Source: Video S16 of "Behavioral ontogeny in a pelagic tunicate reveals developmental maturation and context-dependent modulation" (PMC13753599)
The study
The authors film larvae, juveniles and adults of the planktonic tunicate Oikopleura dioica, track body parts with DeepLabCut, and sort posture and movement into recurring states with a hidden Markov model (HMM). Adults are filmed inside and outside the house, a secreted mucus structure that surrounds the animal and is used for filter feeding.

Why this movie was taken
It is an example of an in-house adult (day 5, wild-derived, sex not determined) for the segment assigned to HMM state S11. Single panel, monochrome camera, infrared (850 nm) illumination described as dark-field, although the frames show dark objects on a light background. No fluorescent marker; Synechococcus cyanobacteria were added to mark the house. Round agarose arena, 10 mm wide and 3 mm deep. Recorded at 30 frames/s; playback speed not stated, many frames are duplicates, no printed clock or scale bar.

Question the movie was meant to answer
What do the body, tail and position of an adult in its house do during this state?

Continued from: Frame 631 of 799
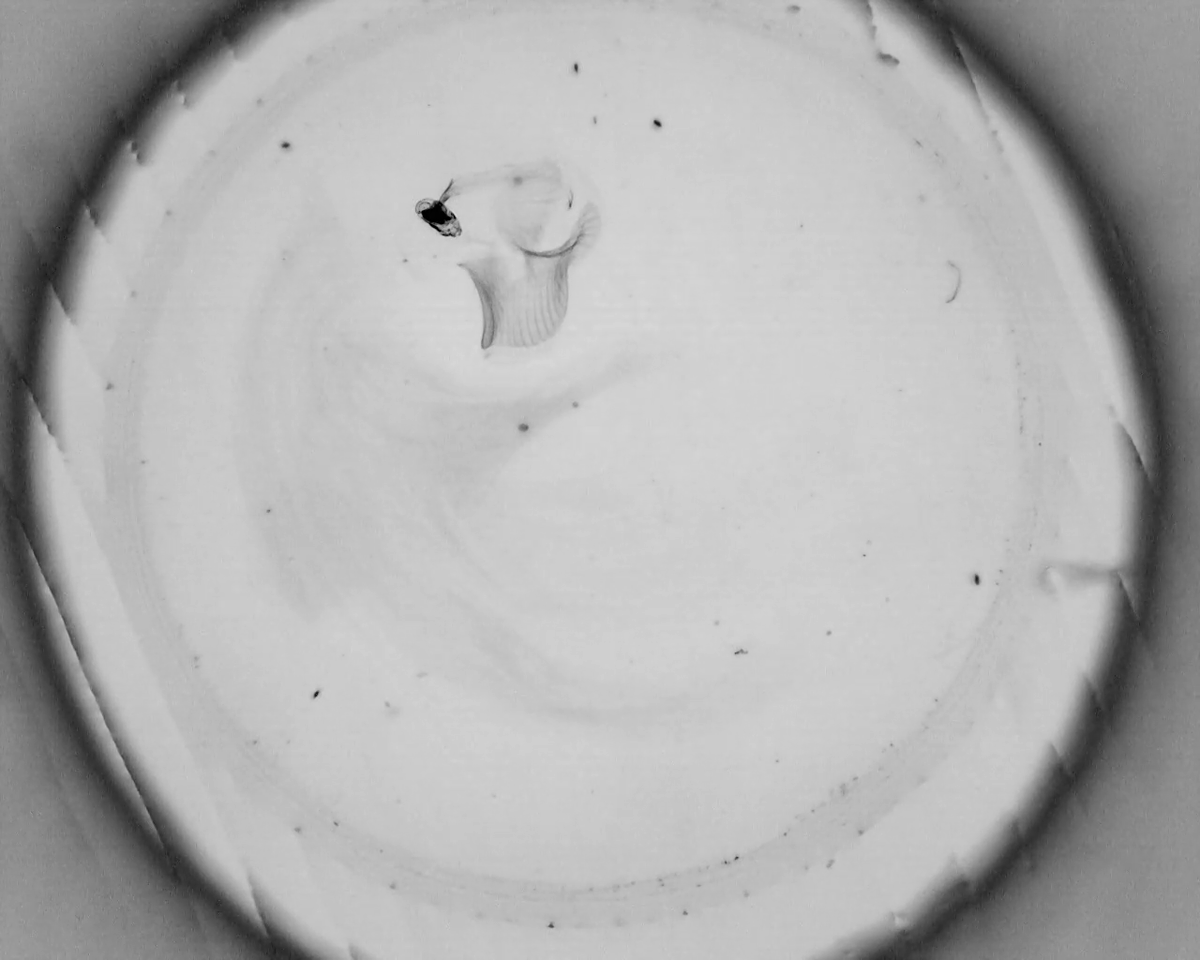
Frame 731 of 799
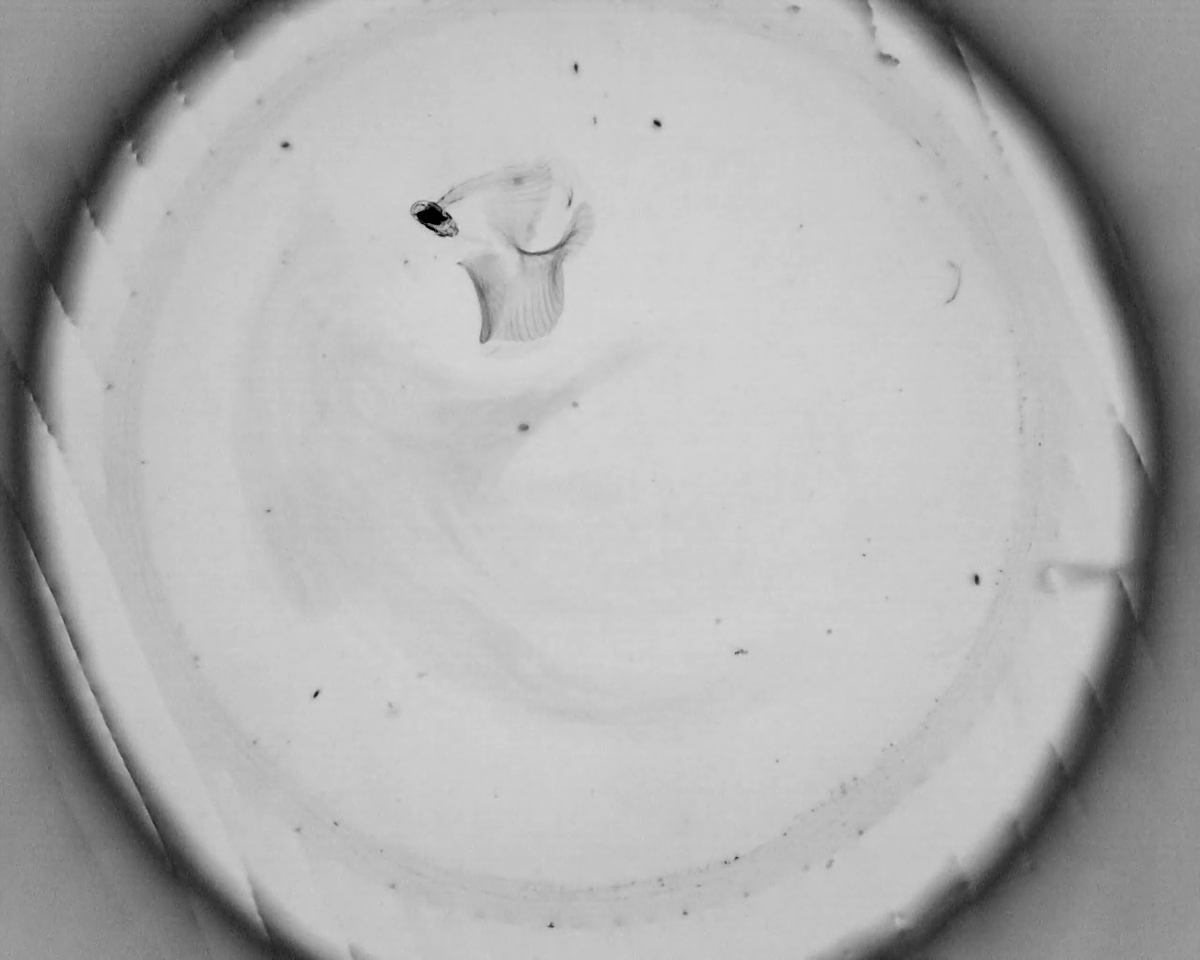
The tail muscles stay still, and the house goes on slackening slowly without the pump. Throughout, the tail lies in the same broad, pale arch from the trunk to a short dark distal streak, with no trough or travelling bend. This is a true arrest, much longer than the brief lapses that broke up the beating.

The filter narrows by a further 7% and shortens slightly, its near wall bows into a sharper curve and its ribs stand out. Fine pleats also appear in the chamber wall beneath the tail. These small, gradual changes, slower the longer the arrest lasts, fit elastic walls settling as water drains and pressure falls, though slow tilting may add to them.

The trunk edges away from the filter by about a tenth of its length, reversing the step it made when beating stopped, while the tail base flattens a little. That is probably passive settling with the house. The surrounding haze hardly moves. The animal stays in its house, so this looks like a feeding pause rather than an escape.

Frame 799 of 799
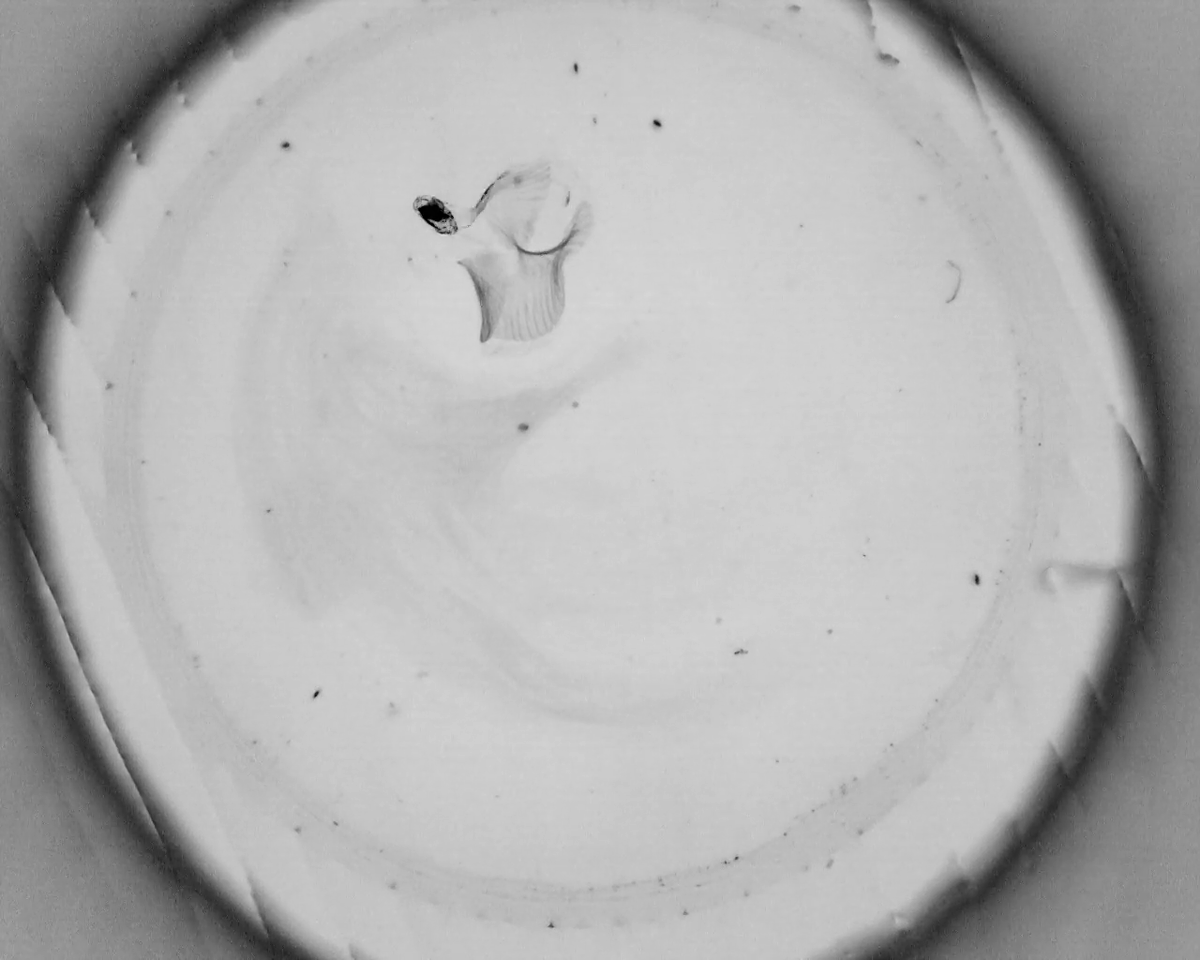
The tail muscles begin to bend the tail again at the very end, after a long arrest. For almost the whole interval the tail stays in its broad, pale arch and the house hardly changes, so slackening has nearly levelled off. The filter stays open without visible pumping, probably held by its own elastic walls and trapped water.

At frame 797 the tail base dips beside the trunk. By 799 it swings low, near the tapered end of the trunk, and the bend has moved outward as a dark, edge-on stretch rising into the old arch. The far dark streak stays almost in place. A bend that starts at the base and then moves outward is what a first contraction near the trunk would produce, and it matches the restart near frame 223. The trunk shifts slightly toward the tail chamber and its organs look rearranged, so it has probably rolled by recoil.

The filter has not yet reinflated, as expected if flow has barely restarted. Two moments cannot separate renewed beating from a single twitch or repositioning, but the animal remains in its house, supporting a temporary pause.

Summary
The tail muscle of this housed *Oikopleura* drives a water pump: alternating contractions beside the notochord bend the tail in waves that, from other work, draw water through the house and inflate its elastic filters (PMC10688231). The tail is already beating in the first frames, and the filter widens by about a sixth by frame 29, so the movie probably opens as the house refills after an earlier slackening. Beating continues to about frame 603, but in bouts. Flattened or skipped strokes, including a clear stop at 217–221, let the trunk step toward the filter and the filter narrow, usually by about 5% and by an eighth near 75 and 391. Full strokes then refill it. After 219 these lapses come mostly every 22 to 32 frames, about four to six beats. From about 609 to 795 the tail is arrested in a pale arch and the filter shrinks by about a quarter from its pumping width, fast at first and then levelling off. At 797–799 a bend starts at the tail base and moves outward. Flow through the filter was never seen directly.

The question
The movie answers this well for one animal. Position: the animal stays in its house and hardly travels; the trunk keeps its tapered, probably mouth, end toward the filter, rocks slightly with the beat and shifts by at most about a quarter of its length as the house fills and relaxes. Tail: it beats with about one full wave along its length, is broken by brief lapses, and then rests in one long arrest. The restarts at 223 and 797–799 show bends leaving the base, so the waves run from trunk to tip. S11 here therefore covers housed pumping, brief relaxations and a pause, if the whole clip carries that label. Another in-house adult from the study shows a similar arched arrest with a narrowing filter and a restart at the base, so the behaviour is not peculiar to this animal, and one clip cannot show what distinguishes S11. A beat takes about 5 file frames, but because playback is unknown and images are repeated, this gives no firm frequency.

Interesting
1. The house relaxes a little every few beats, long before the full arrest. In other work, relaxing and suddenly reinflating the filters frees trapped particles to move toward the mouth (PMC10688231), so these lapses may be small clearing strokes. I am confident of the rhythm and unsure of its purpose. Fluorescent particles on the filter, filmed at high speed, would test whether they move at each refill.

2. The filter slackens quickly when beating stops and then nearly levels off, still open, while pleats appear in the chamber wall. Elastic mucous walls may store part of the pumping pressure and keep the filter usable through pauses. I am fairly confident, because weaker strokes gave smaller versions of the same change, but tilting could add some shrinkage. Two-angle filming with tracer beads or pressure measurements would separate these.

3. The arrested tail keeps one arched posture, and at both restarts (223 and 797–799) the base bends while the distal streak stays put. The tip may rest against the chamber wall, with activation beginning near the trunk. I am confident of the order and unsure of the wall contact. High-speed side views with tail-muscle calcium imaging would test both.

